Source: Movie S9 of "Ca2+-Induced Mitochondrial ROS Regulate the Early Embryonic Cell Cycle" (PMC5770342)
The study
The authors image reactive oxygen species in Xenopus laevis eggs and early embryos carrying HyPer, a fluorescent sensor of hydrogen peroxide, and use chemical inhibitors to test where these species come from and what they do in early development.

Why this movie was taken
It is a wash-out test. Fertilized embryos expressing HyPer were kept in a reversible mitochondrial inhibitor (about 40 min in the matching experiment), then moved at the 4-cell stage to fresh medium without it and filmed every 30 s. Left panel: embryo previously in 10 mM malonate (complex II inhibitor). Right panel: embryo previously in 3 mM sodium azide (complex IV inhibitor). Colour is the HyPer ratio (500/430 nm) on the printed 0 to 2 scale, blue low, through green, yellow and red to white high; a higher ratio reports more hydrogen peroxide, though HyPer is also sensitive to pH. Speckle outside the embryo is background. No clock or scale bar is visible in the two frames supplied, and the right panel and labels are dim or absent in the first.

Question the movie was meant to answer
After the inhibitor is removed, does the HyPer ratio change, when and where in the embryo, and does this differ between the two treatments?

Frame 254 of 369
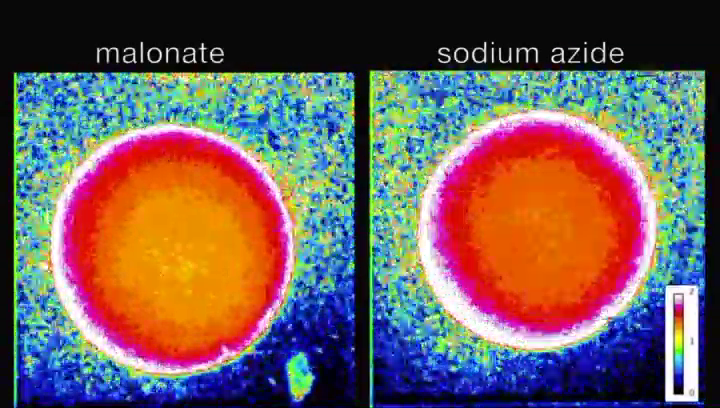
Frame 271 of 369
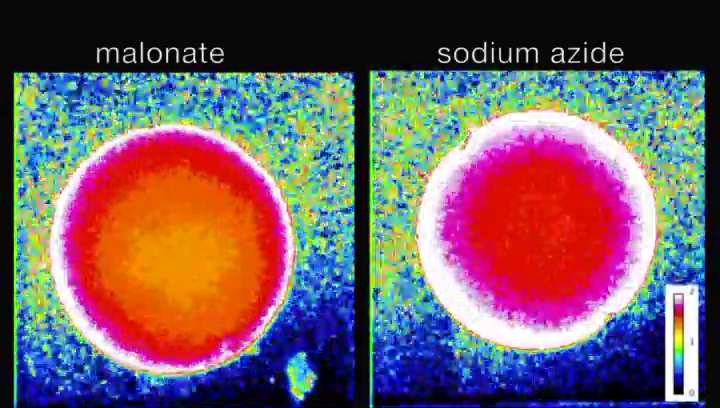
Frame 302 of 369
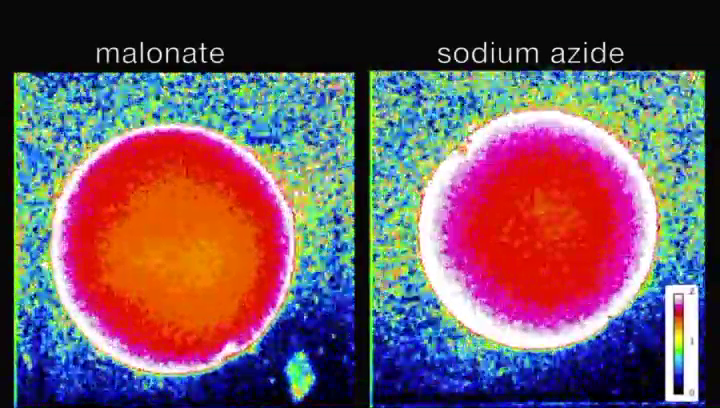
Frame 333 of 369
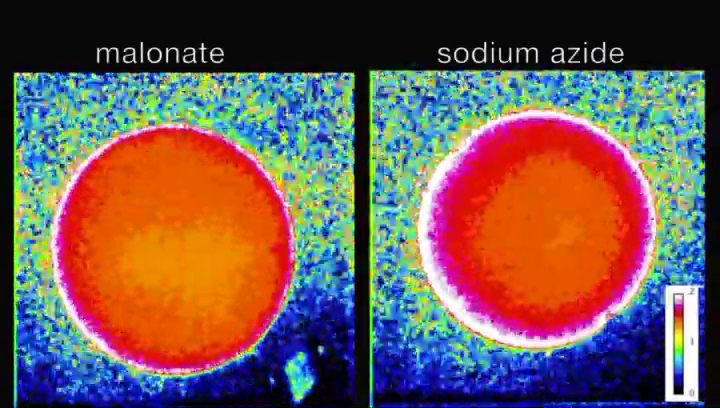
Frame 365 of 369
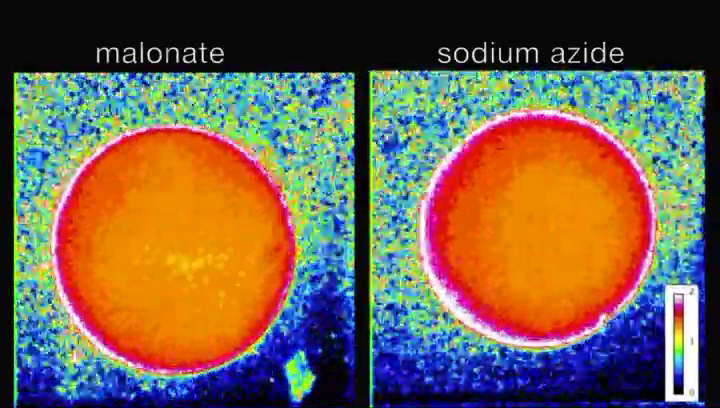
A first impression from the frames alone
After azide removal HyPer overshoots, then falls while respiration is presumably still recovering. Seen: the azide embryo overtakes, and its core reaches about 1.55 with a thick off-scale rim around frames 277-291. The core then drops back to about 1.3 by the end. The malonate embryo shows a smaller, slower hump. A simple wash-out would rise to a plateau. Inference: the hump could be (a) a burst from oxidation of succinate accumulated during the complex IV block, (b) late recovery of catalase, which azide also inhibits, (c) a cell-cycle swing riding on recovery, or (d) transient cytoplasmic alkalinisation. Established elsewhere: succinate-driven superoxide on release of a respiratory block is known in mammalian tissue. It is not shown in this embryo.

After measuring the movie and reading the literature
Peroxide sensor signal humps after azide removal
In the one azide-treated frog embryo filmed after the drug was removed, the hydrogen peroxide sensor signal rose to a peak about 18.5 minutes into the film and fell by about 17% in the next 10 minutes, and the one malonate-treated embryo made a smaller hump at nearly the same time; the cause was not tested.

What was not tested comes first. The movie has one embryo per drug, no untreated embryo, no pH sensor, no raw channels, and less than one cell cycle. The cause of the hump cannot be settled from it.

The hump itself is real in the pixels. After drug removal the simplest expectation is a climb to a plateau. The one azide embryo instead climbs from a decoded ratio of about 0.44, overtakes the malonate embryo at 14.5 min, peaks near 1.71 at 18.5 min and falls to 1.41 by 28.5 min. Its core, never off scale, shows the same shape (1.56 to 1.31), so saturation does not create it. The one malonate embryo peaks at 1.52 and falls to 1.36. The two peaks are 1-2.5 min apart, so the malonate hump is smaller but hardly slower. Whether azide exceeds an untreated sibling is unknown: the core lies within the published control spread.

Normal embryos swing in HyPer with each division. In Movies S10 and S11, 15 whole-embryo falls reach at most 7.4%, and 14 of 15 last 12-18 min. The washout falls are larger (azide 17.0%, malonate 10.3%) and flatten sooner, 8.5-10 min after the peak. Both facts count against a plain cell-cycle swing. In its favour, two embryos released from different blocks turn over almost together, most azide embryos resume division (39 of 42), and one azide indentation deepens just after the peak. That last evidence is weak: a second azide indentation does not follow, no malonate furrow was found, and Figure 7F places divisions near troughs. I still prefer a restarted cycle riding on recovery, at about 45%, with extra amplitude unexplained.

A redox burst or late recovery of peroxide removal, alkalinisation as azide leaves, and a lamp or background-subtraction change all remain open. A succinate burst through complex I is the least favoured burst: rotenone did not lower ROS here, and published bursts start within about a minute of reoxygenation. SypHer was flat with azide present and in normal cycles, but was not reported for washout in the parts read. Unequal falls and an unchanged background argue against the lamp without excluding it.

The paper samples washout only at 0, 40 and 70 min, so the hump falls between its points and is not described; the group mean shows no excess at 40 or 70 min. What is new is a description of two embryos. The deciding test is a longer film with SypHer, untreated siblings and cycle-arrested embryos.

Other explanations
(1) Redox burst or late recovery of peroxide removal after azide, about 23%. For: both falls exceed normal cycles, azide most. Against a succinate burst through complex I: rotenone did not lower ROS in these embryos; in isolated mammalian mitochondria the burst starts within about a minute of reoxygenation, while this signal climbs for 18.5 min, although slow azide loss could delay it. Complex II/III sources and catalase recovery are untested (azide inhibits catalase: established knowledge).
(2) Cytoplasmic alkalinisation, about 13%. For: HyPer is pH sensitive and azide is a permeant weak acid whose exit could raise pH (established knowledge, applied by inference). Against: SypHer unchanged with azide present in oocytes (Figure S3 legend and text) and flat during normal cycles. Neither tests washout.
(3) Lamp, focus or background-subtraction change, about 12%. For: near-simultaneous peaks; ratio made by background subtraction, smoothing and division; raw channels not shown; debris reference too noisy. Against: unequal falls (17% and 10%) and no background hump. Not excluded.
(4) Decoding or saturation artefact, under 3%: the unsaturated core shows the same hump; saturation only hides amplitude.
Remainder: combinations or causes not listed.

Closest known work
Nearest: PMC5770342 (source, opened). Same embryos, sensor and washout; reports recovery, and separately the HyPer oscillation with division. What is left as new: the hump between 15 and 28 min in two embryos and its size relative to normal cycles; no mechanism.
PMC11066467 (opened, passages): isolated mammalian mitochondria, reoxygenated, make a succinate-driven, rotenone-sensitive peroxide burst within about a minute. Same idea of release from a block; different system, speed and complex I dependence.
PMC9329100 (opened, passages): early Xenopus oocytes lack active complex I but stage VI oocytes have it, so its absence cannot be used to exclude reverse transport here; no washout in the passages read.
PMC5678286 (abstract only): disputes succinate-driven reverse flow in reperfused heart. PMC3921120 (abstract only): about 30 min Xenopus cycles; no ROS in abstract.

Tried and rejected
Claim dropped: that azide rises above the untreated level. Whole-embryo 1.71 is above the DMSO mean of about 1.5 (Figure 6B), but the core (1.56) is within its error bar, the region the authors measured is unknown, and control ratios vary between experiments (about 1.4 in Figure 7F, 1.7 in 7G, 3-4 scale in S11).
Azide start at 0.19: rejected, fade-in. Frame-by-frame timing: rejected, only 58 real time points. First outline tracker: too noisy; a level-contour version found one azide notch change and no clear malonate furrow. First S10/S11 measurement returned nothing and was repeated on every fourth frame. Outline solidity gave no usable cleavage clock in S10 and a mixed one in S11. Debris reference: too noisy. Searches for a washout rebound or Xenopus follow-up found no match in titles and abstracts; a limited search.

